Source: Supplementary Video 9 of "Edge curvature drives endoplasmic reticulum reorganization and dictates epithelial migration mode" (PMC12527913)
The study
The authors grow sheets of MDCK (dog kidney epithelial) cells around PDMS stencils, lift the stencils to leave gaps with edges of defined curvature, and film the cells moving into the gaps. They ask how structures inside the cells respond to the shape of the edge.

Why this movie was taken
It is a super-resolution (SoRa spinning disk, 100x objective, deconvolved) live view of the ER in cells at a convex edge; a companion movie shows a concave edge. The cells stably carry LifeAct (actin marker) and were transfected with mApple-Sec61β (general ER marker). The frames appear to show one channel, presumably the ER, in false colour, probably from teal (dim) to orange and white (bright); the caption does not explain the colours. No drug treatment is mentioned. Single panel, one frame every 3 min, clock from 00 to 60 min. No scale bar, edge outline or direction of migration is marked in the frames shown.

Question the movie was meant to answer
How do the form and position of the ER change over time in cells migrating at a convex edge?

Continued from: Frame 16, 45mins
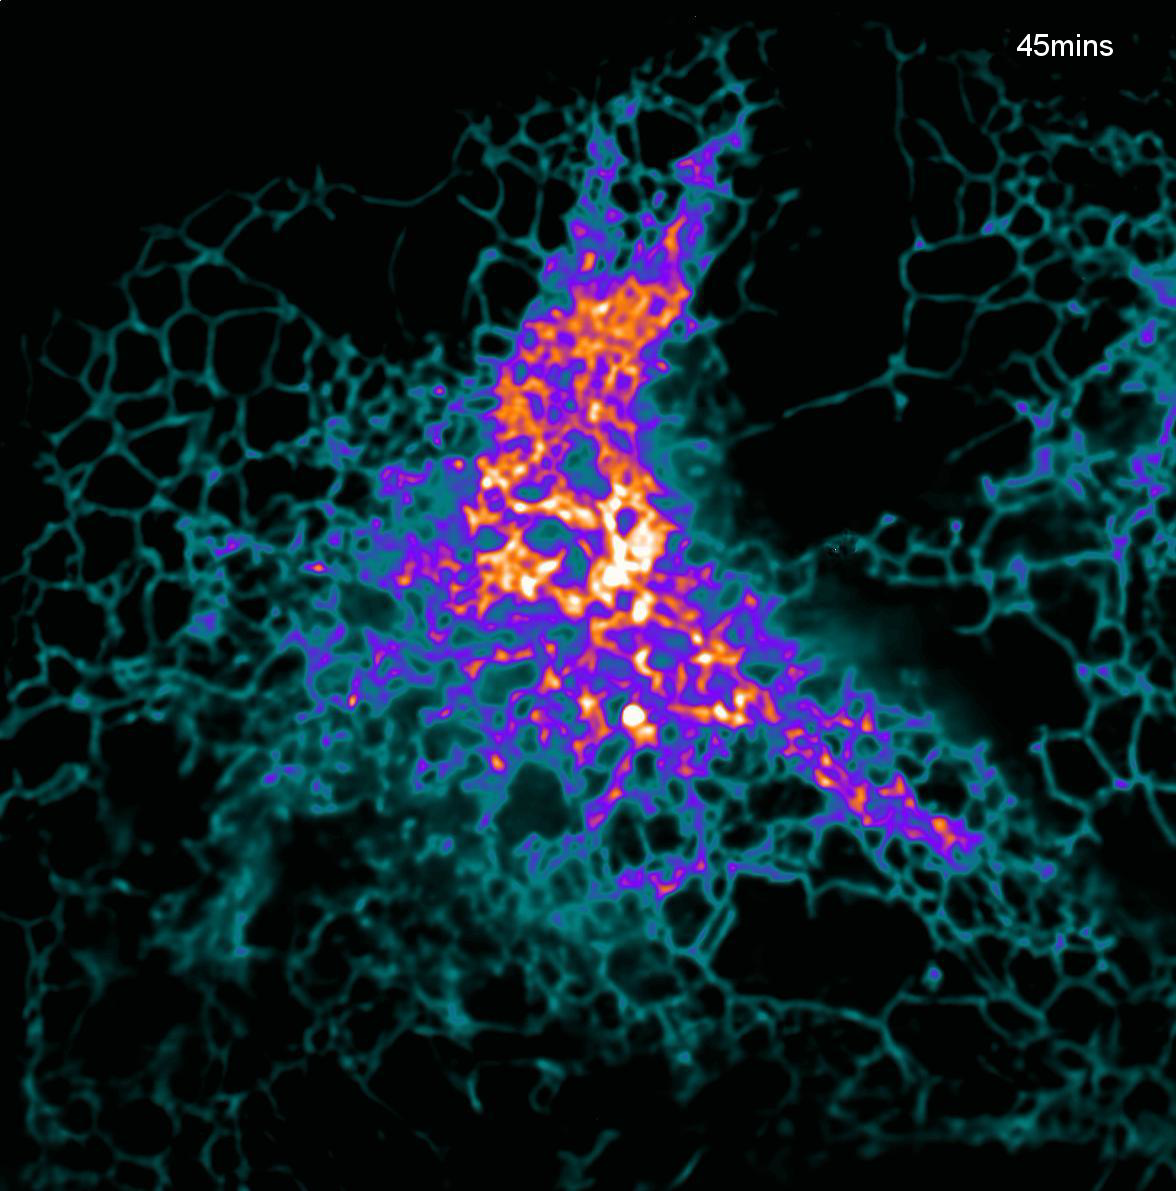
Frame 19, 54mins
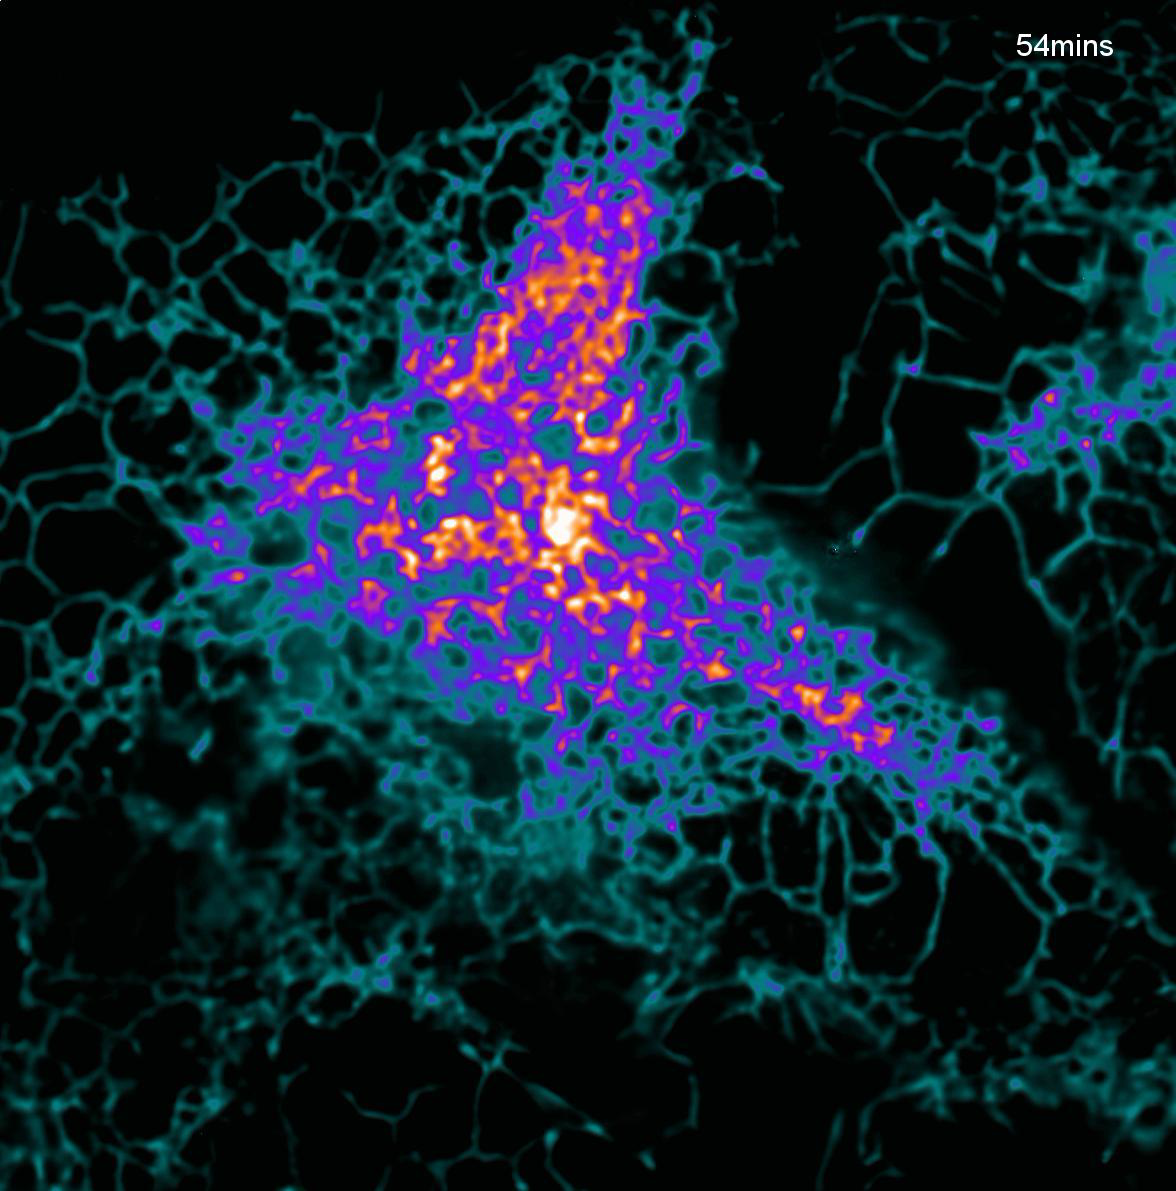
The cell now moves ER bulk into the territory its tubules had pioneered. Polygons fill most of the flank's empty bay by 48 min. Dense Sec61β-labelled strands push outward from the core, more than doubling the dense area on the flank between 45 and 54 min and turning the wedge into a broad, many-armed body; they enter ground the mesh has held for at least 20 min. As the core spreads it loosens, and the bright basal spot fades. Peak signal falls while labelled area grows a little, suggesting redistribution, perhaps with cell flattening, rather than new ER. Moderately dense ER also refills the tip, reversing its earlier retreat, and the foremost tubules reach the limit of the field.

At the rear, the void beneath the oblique strand is crossed by mesh at 51 min, then by long, near-parallel tubules by 54 min as the strand shifts forward. They are probably drawn out by that movement or extended along microtubules.

Across the hazy boundary, a clearer dark strip separates the networks farther rearward, favouring a separate neighbouring cell. Nearer the front, tubules from the opposite network still meet the core's fringe at 48, 51 and 54 min, so overlap or continuity is not excluded.

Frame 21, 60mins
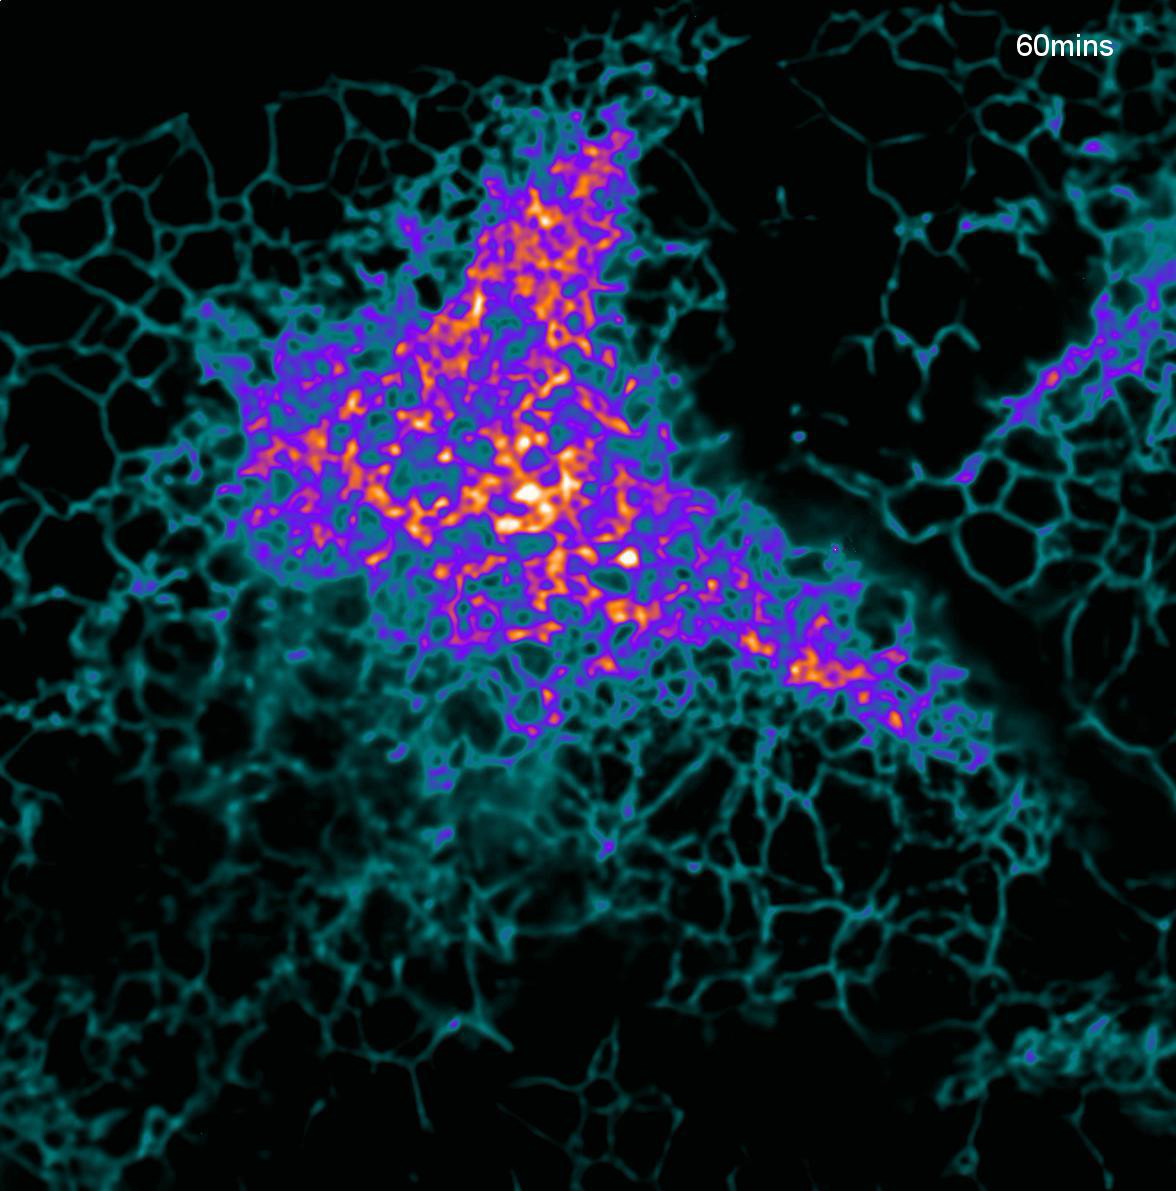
The cell is consolidating its redistributed ER while closed tubular network lines more of its spreading border. The separate dense arms on the flank merge by 60 min into one rounded lobe. Its lower arms draw back slightly while its upper part moves toward the border, so the lobe's outermost reach stalls even as dense ER fills the ground between the arms and also moves farther into the tip. The core's brightest patch breaks into smaller foci, suggesting local remodelling rather than synthesis.

Along the flank, large polygons replace many free-ended tubules as the border advances modestly; the foremost mesh has reached the limit of the field, so further advance of the tip cannot be judged. Below the oblique strand, the parallel tubules become branched polygons by 57 min and persist at 60 min, supporting extension followed by cross-bridging, probably through atlastin-mediated fusion. The strand and core shift forward together, though drift may contribute.

Across the hazy boundary, tubules rearrange into closed mesh. They approach the core's blurred margin, but none clearly joins its mesh and the dark gap persists, favouring a separate neighbour. Overall, spreading here involves repeated tubular outgrowth and network closure, with dense ER following unevenly; whether convex curvature causes this requires comparison with a concave edge.

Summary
The ER is one continuous membrane system, and this cell moves its parts at different rates. Thin Sec61β-labelled tubules lead, joining into polygonal mesh. Dense ER, probably tight tubular matrix with some sheets, lags and changes shape.

At 0 min a broad dense interior grades into a short peripheral mesh. The foremost ER advances early, then nearly stops until about 40 min; by 48 min it reaches the limit of the field. By 18 min the interior has narrowed and brightened into a wedge, probably through lateral squeezing, axial tension or local thickening, while open mesh spreads along one flank. Flank outgrowth then speeds up nearly threefold from 18 to 27 min. By 36 min long tubules and large polygons extend well beyond the core, and by 45 min the flank has closed much of its lag behind the tip. Dense ER spreads into it, mostly from 45 to 54 min, and forms a rounded lobe by 60 min. The brightest signal declines while the overall displayed signal stays about level, which favours redistribution over bleaching or new ER.

Tubule growth along microtubules, atlastin-mediated fusion and actin-driven cell spreading probably underlie this sequence, but none of those components is visible here.

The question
The movie answers this partly. The outer ER stays tubular throughout and expands as the cell spreads, with free-ended tubules repeatedly becoming closed polygons (27, 36, 45 and 60 min). Dense ER stays behind the border. It condenses into a wedge (18 and 36 min), shortens from the rear and tilts (45 min), then broadens toward the flank (60 min). The rim of thin mesh ahead of it roughly doubles in width by 45 min, then narrows as dense ER follows.

Companion movies of other cells support this reading. At another convex edge, actin-labelled lamella lies ahead of the ER and is later filled by tubular mesh. In the concave companion, dense ER instead moves close to the border and the thin rim roughly halves. With one super-resolution cell for each edge, this fits a curvature effect but does not prove it. Dense tubules cannot be separated confidently from sheets, since even closer imaging finds a continuum of holed sheets and clustered tubules (PMC6314542), and drift may add to some displacements.

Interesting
First, dense ER enters the flank only after mesh has occupied it for at least 20 min. The mesh could be a scaffold, or thickening cytoplasm could admit denser ER later. The delay is clear; its cause is uncertain. Imaging microtubules and cell height, with brief nocodazole or atlastin depletion, would test this.

Second, a dense strand lies roughly parallel to the probable cell–cell boundary and persists from 45 to 60 min. Junctional tension or microtubules might align it. I am moderately sure of the alignment, but less of the boundary: sharp tubules from the opposite network meet the core's blurred margin between 30 and 54 min, so the cells may overlap there, or be one. E-cadherin and actin labelling, then laser cutting of any junction, would help.

Third, a compact bright spot at the core's base is traceable from the start to 45 min, dimming briefly at 27 to 30 min, and moves forward with the core before fading. It could be stacked ER or a local thickening. Larger bright bodies persist in the concave companion, so they may accompany marker expression; yet in COS-7 cells an RFP tag prevented the ER bundling that small-tagged Sec61β causes (PMC6019657). Its identity is a guess. Endogenous tagging and correlative electron microscopy would distinguish these.

